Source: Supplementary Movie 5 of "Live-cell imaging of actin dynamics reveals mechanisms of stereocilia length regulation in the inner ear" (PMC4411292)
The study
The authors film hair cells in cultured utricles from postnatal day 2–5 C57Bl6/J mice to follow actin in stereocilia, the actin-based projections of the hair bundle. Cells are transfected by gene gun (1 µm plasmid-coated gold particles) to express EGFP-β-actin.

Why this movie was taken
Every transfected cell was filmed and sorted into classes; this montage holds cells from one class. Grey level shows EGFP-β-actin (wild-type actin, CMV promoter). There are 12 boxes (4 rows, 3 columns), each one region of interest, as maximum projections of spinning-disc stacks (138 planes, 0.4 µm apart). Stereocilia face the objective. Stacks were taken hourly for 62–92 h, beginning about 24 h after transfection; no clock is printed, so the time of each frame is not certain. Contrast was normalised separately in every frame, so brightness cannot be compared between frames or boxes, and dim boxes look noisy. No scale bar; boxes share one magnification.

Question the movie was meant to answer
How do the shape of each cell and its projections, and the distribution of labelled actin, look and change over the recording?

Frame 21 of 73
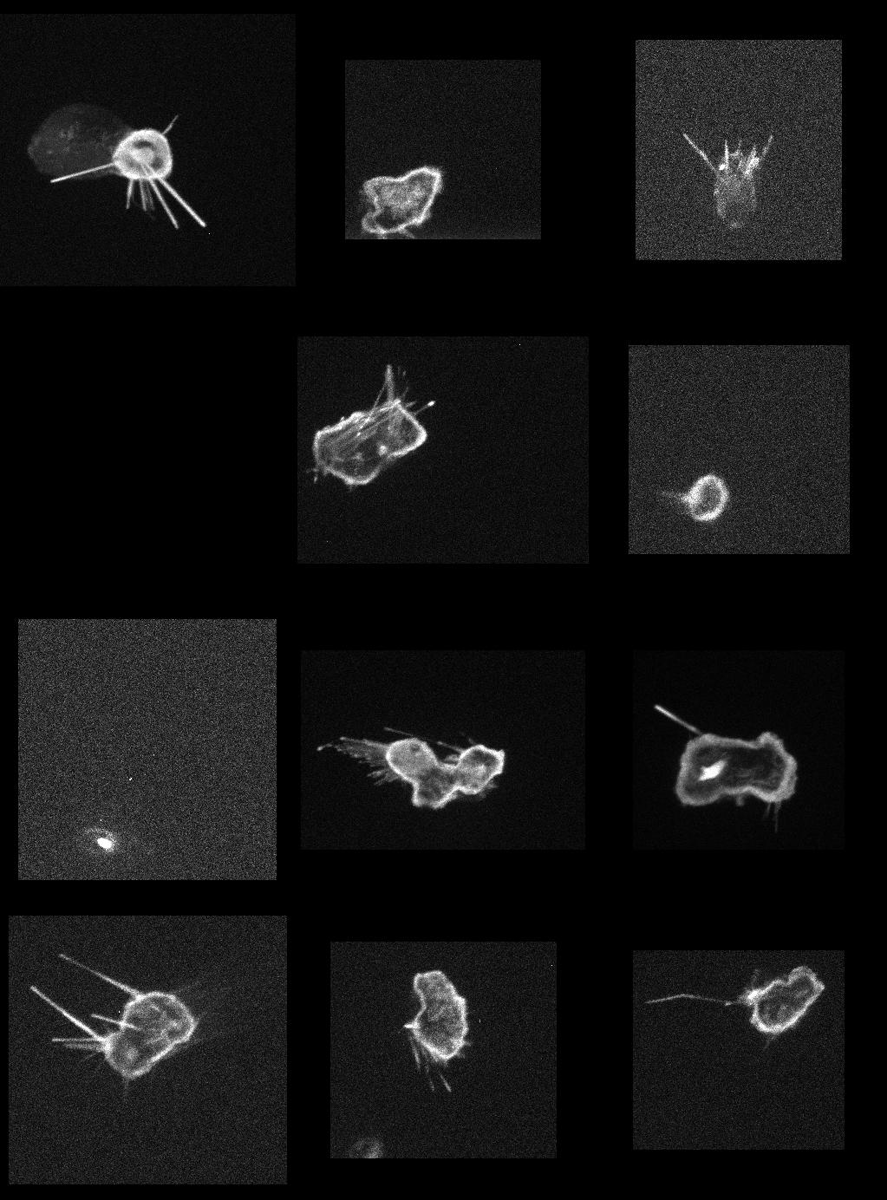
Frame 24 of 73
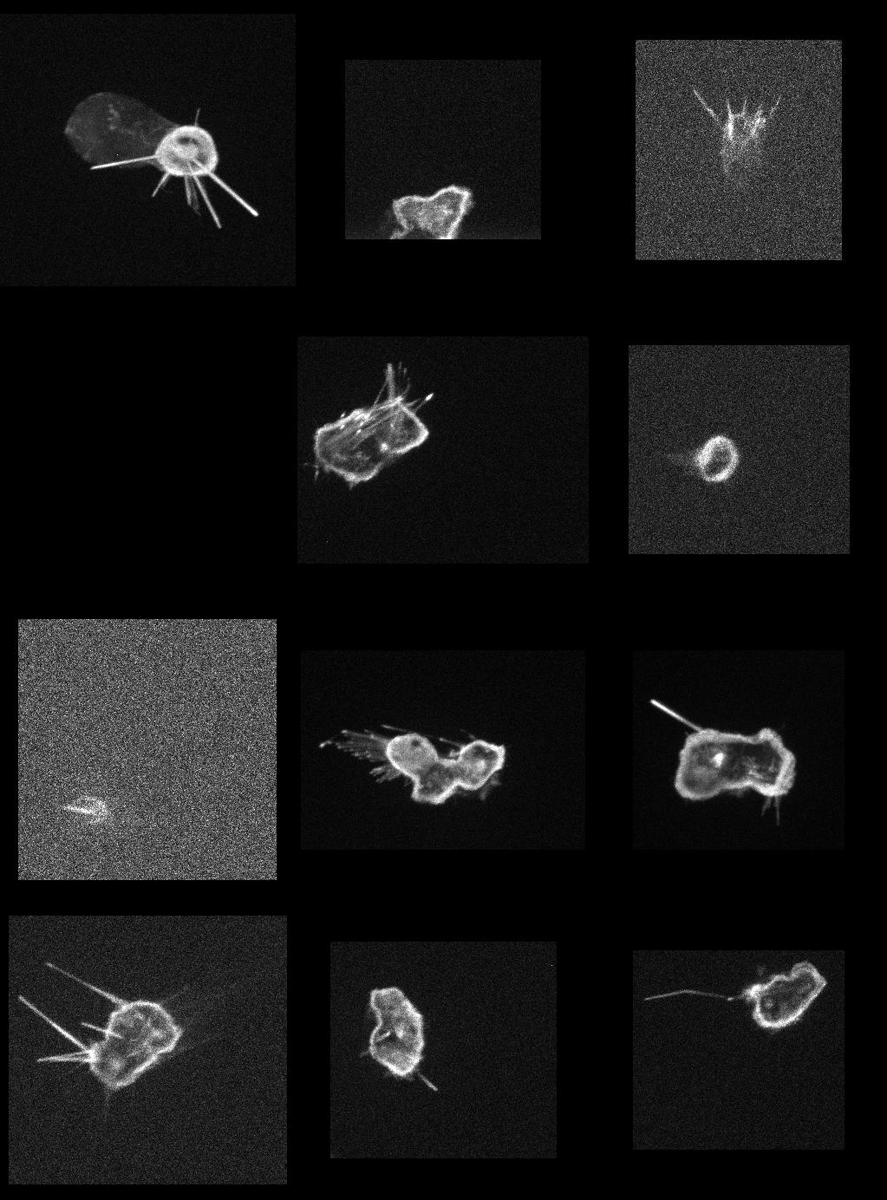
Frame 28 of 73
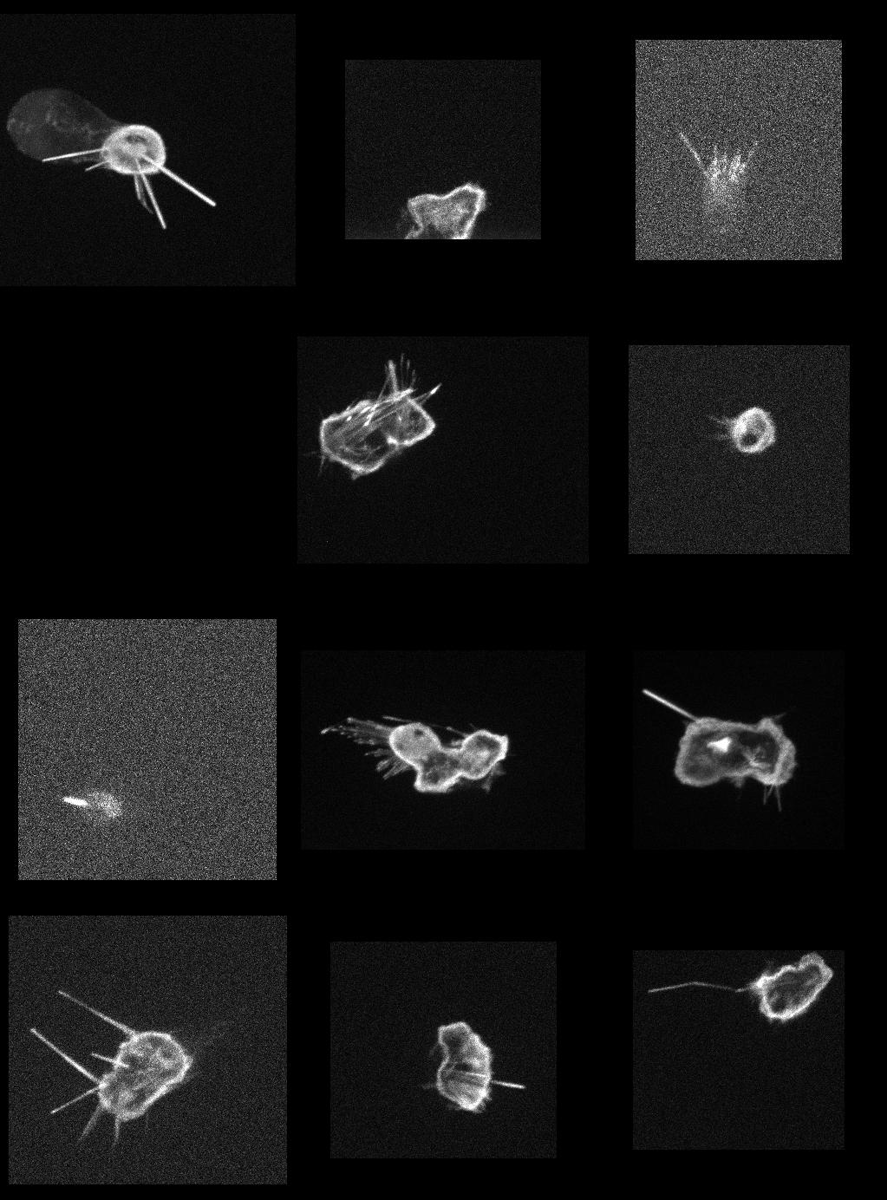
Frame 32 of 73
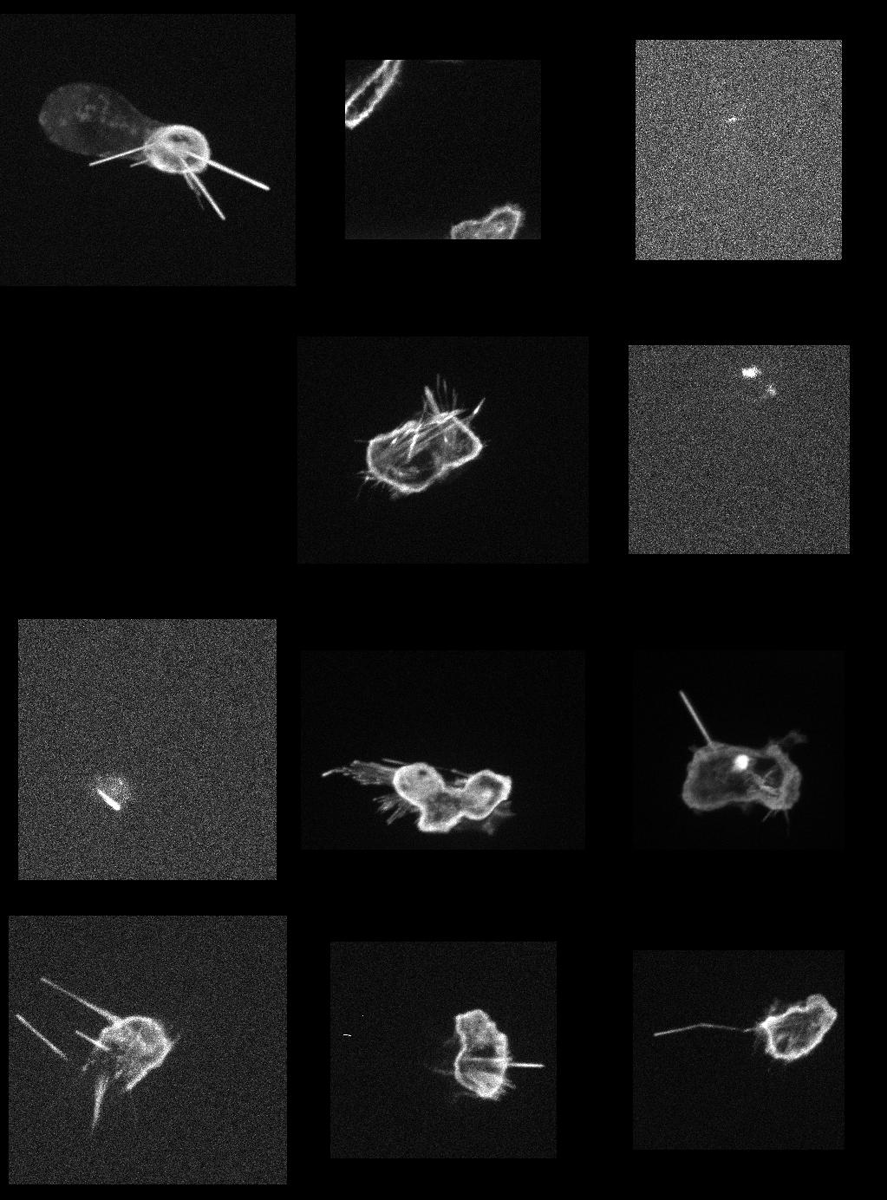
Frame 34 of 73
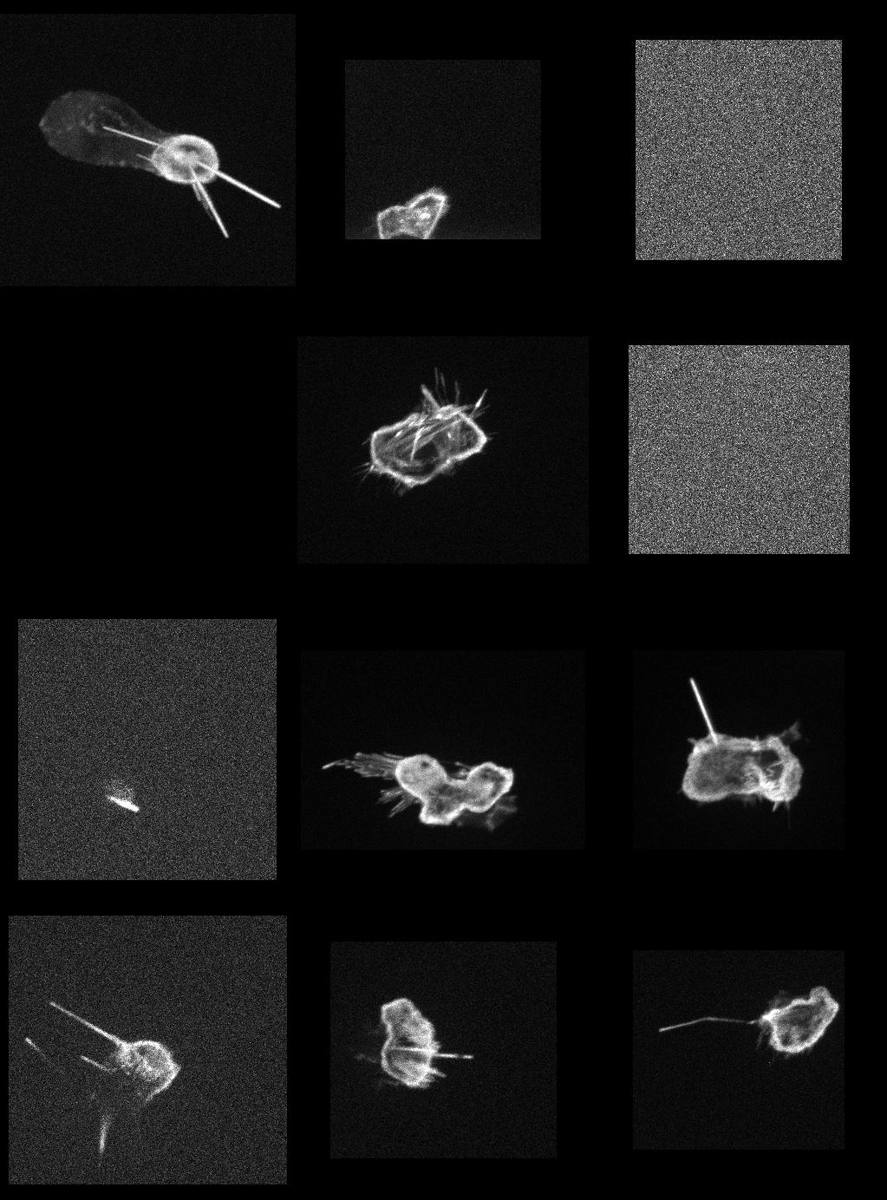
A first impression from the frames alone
Apex fills with actin meshwork as the dense actin body disappears. Through about frame 20 this apex is a thick cortical ring around an actin-poor interior, with one very bright mobile body. From about 23 the body shrinks, briefly enlarges and rounds (28-32), then is nearly gone by 34. Over the same period the interior fills with diffuse label and then with parallel strands across the waist (35-46). The comparison is made within each frame, so changes in contrast between frames alone do not create it. The body may be a store or collapsed bundle that is taken apart to supply a new apical meshwork, which would make it a supply of subunits and not inert debris. A rise in expression, or shedding of the body, could give the same timing.

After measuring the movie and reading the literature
Cell surface fills with actin, bright clump vanishes
In one damaged inner-ear cell the top surface fills with actin while a bright actin clump disappears, but most of the filling came after the clump had gone and three other cells filled without such a clump, so it is probably not the main supply.

What cannot be tested comes first: there are no z-stacks, raw intensities or photoconversion of the body, so where its actin went is unknown. The finding rests on one cell.

The description holds. This cell begins as a bright cortical ring around a dark interior with very bright bodies. As a ratio to the cortex in the same frame, the interior rises from 0.34 at frame 20 to 0.99 at frame 46. The body shrinks, regrows, rounds up and is nearly gone by frame 34, with a dot to frame 39. Per-frame contrast scaling cannot make this trend.

The proposed link is not supported as the main cause. Body signal fell about ninefold (frames 20-26), rose sevenfold (26-32), then fell more than tenfold (32-34); the interior at those times was 0.34, 0.48, 0.56 and 0.61. Of the rise to frame 46, 58% came afterwards. Changes in body and interior are uncorrelated at lags of 0-3 frames. One result leans the other way: mean interior steps were 0.025 while the body shrank and 0.012 while it regrew, on nine and five steps. Steps after it was gone or flat were the largest, 0.031. The regrowth also means that projected size is a poor measure of content. A bundle tipping towards the objective would shorten and round like this, and at frame 17 its frayed end crosses the cell edge. That is inference.

Cells without a body are the useful comparison. Of seven other ring-like apices followed, three clearly fill with no dense body beforehand: one in Movie 2 and two in Movie 3, the paper's stereociliogenesis groups. Two of the three also develop a round dark hole, as the target does. Two more rise but are poorly outlined, one could not be measured, and one in Movie 4 gains a clump while its darkest areas stay dark. I chose these cells by eye.

The likeliest account is apical remodelling, perhaps building a cuticular plate around a fonticulus, overlapping with independent loss of a damaged bundle. Plate identity is inferred; stress fibres or a damage response remain possible, and the fill later dips to 0.69.

The paper's Fig. 2 already shows a hair cell apex filling around a dark spot, with cuticular plate signal rising. It excludes damaged cells and does not mention this event. Resorption of collapsed stereocilia and a cuticular plate with an actin-free fonticulus are known from cochlea. What is left as new is only their coincidence in one live cell; nothing shows that one feeds the other.

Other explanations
1. Body taken apart as main supply. For: f20-26 loss goes with a rise of 0.14, and steps are smaller while the body regrows. Against: no significant coupling, 58% of the rise afterwards, 3 of 7 other cells fill without one. A minor early part is not excluded: body saturated, maximum projection not additive, subunits could be held in a dim pool and used later than 3 frames. About 10%.
2. Rising expression alone. For: CMV promoter; Fig. 2 shows the cuticular plate brightening. Against: new patterned structure and a tripled ratio to cortex. The Movie 4 cell is only a weak counter-example, since its median also rises. Likely contributor; whole account about 10%.
3. Contrast scaling. A same-frame ratio removes it for the trend if display is linear. Under 5%.
4. For the body: tilting rather than loss. For: it shortens, regrows and rounds (f20-32); at f17 a frayed end crosses the cell edge, as if on the surface. Against: it ends as a dot, then nothing. Tilt behind the f23-32 changes about 60%, no z to test it; shedding, disassembly and engulfment cannot be told apart for the final loss.
5. Body supplies the long rod. Against: no rod gain at f32-40, when the body finally went (length 61-65 px, signal 388-436). It did gain before (305 at f25 to 441 at f30), while the body was regrowing. Before f23 tracking failed.

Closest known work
PMC4411292 (opened): nearest. Fig. 2 and the stereociliogenesis movies already contain apical filling. Left as new: only the coincidence, in one damaged cell, with loss of a dense mobile actin body.
PMC4321040 (opened, passages only): staurosporine makes stereocilia fuse and their actin bundles resorb into the cytoplasm without hair-cell death. Same: a collapsed bundle can be taken apart. Differs: cochlea, drug; supply to a meshwork not mentioned in the passages read.
PMC13072209 (opened, passages only): developing cochlear cuticular plate gains F-actin around a persistent actin-free fonticulus. Same: apical meshwork with a hole. Differs: fixed cochlear cells.
PMC10259482 (abstract only): noise-damaged stereocilia cores repaired with newly synthesised actin.
PMC4406144 (opening only): macrophages after hair-cell injury in mouse utricle; bears on clearance.

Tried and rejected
Background noise as an absolute brightness scale: jumps at f10, f28, f33, f56 and falls below one grey level. First segmentation failed. General body threshold in a check also took in cortex and rod base; a check track used. Rod tracking before f23 merged with the cell. Movie 6 middle cell: early contours fail. Movie 3 row 4 col 1: contours loose. Claim that the Movie 4 cell does not fill: narrowed, because its median rises. Mass balance: impossible with saturation and maximum projection.

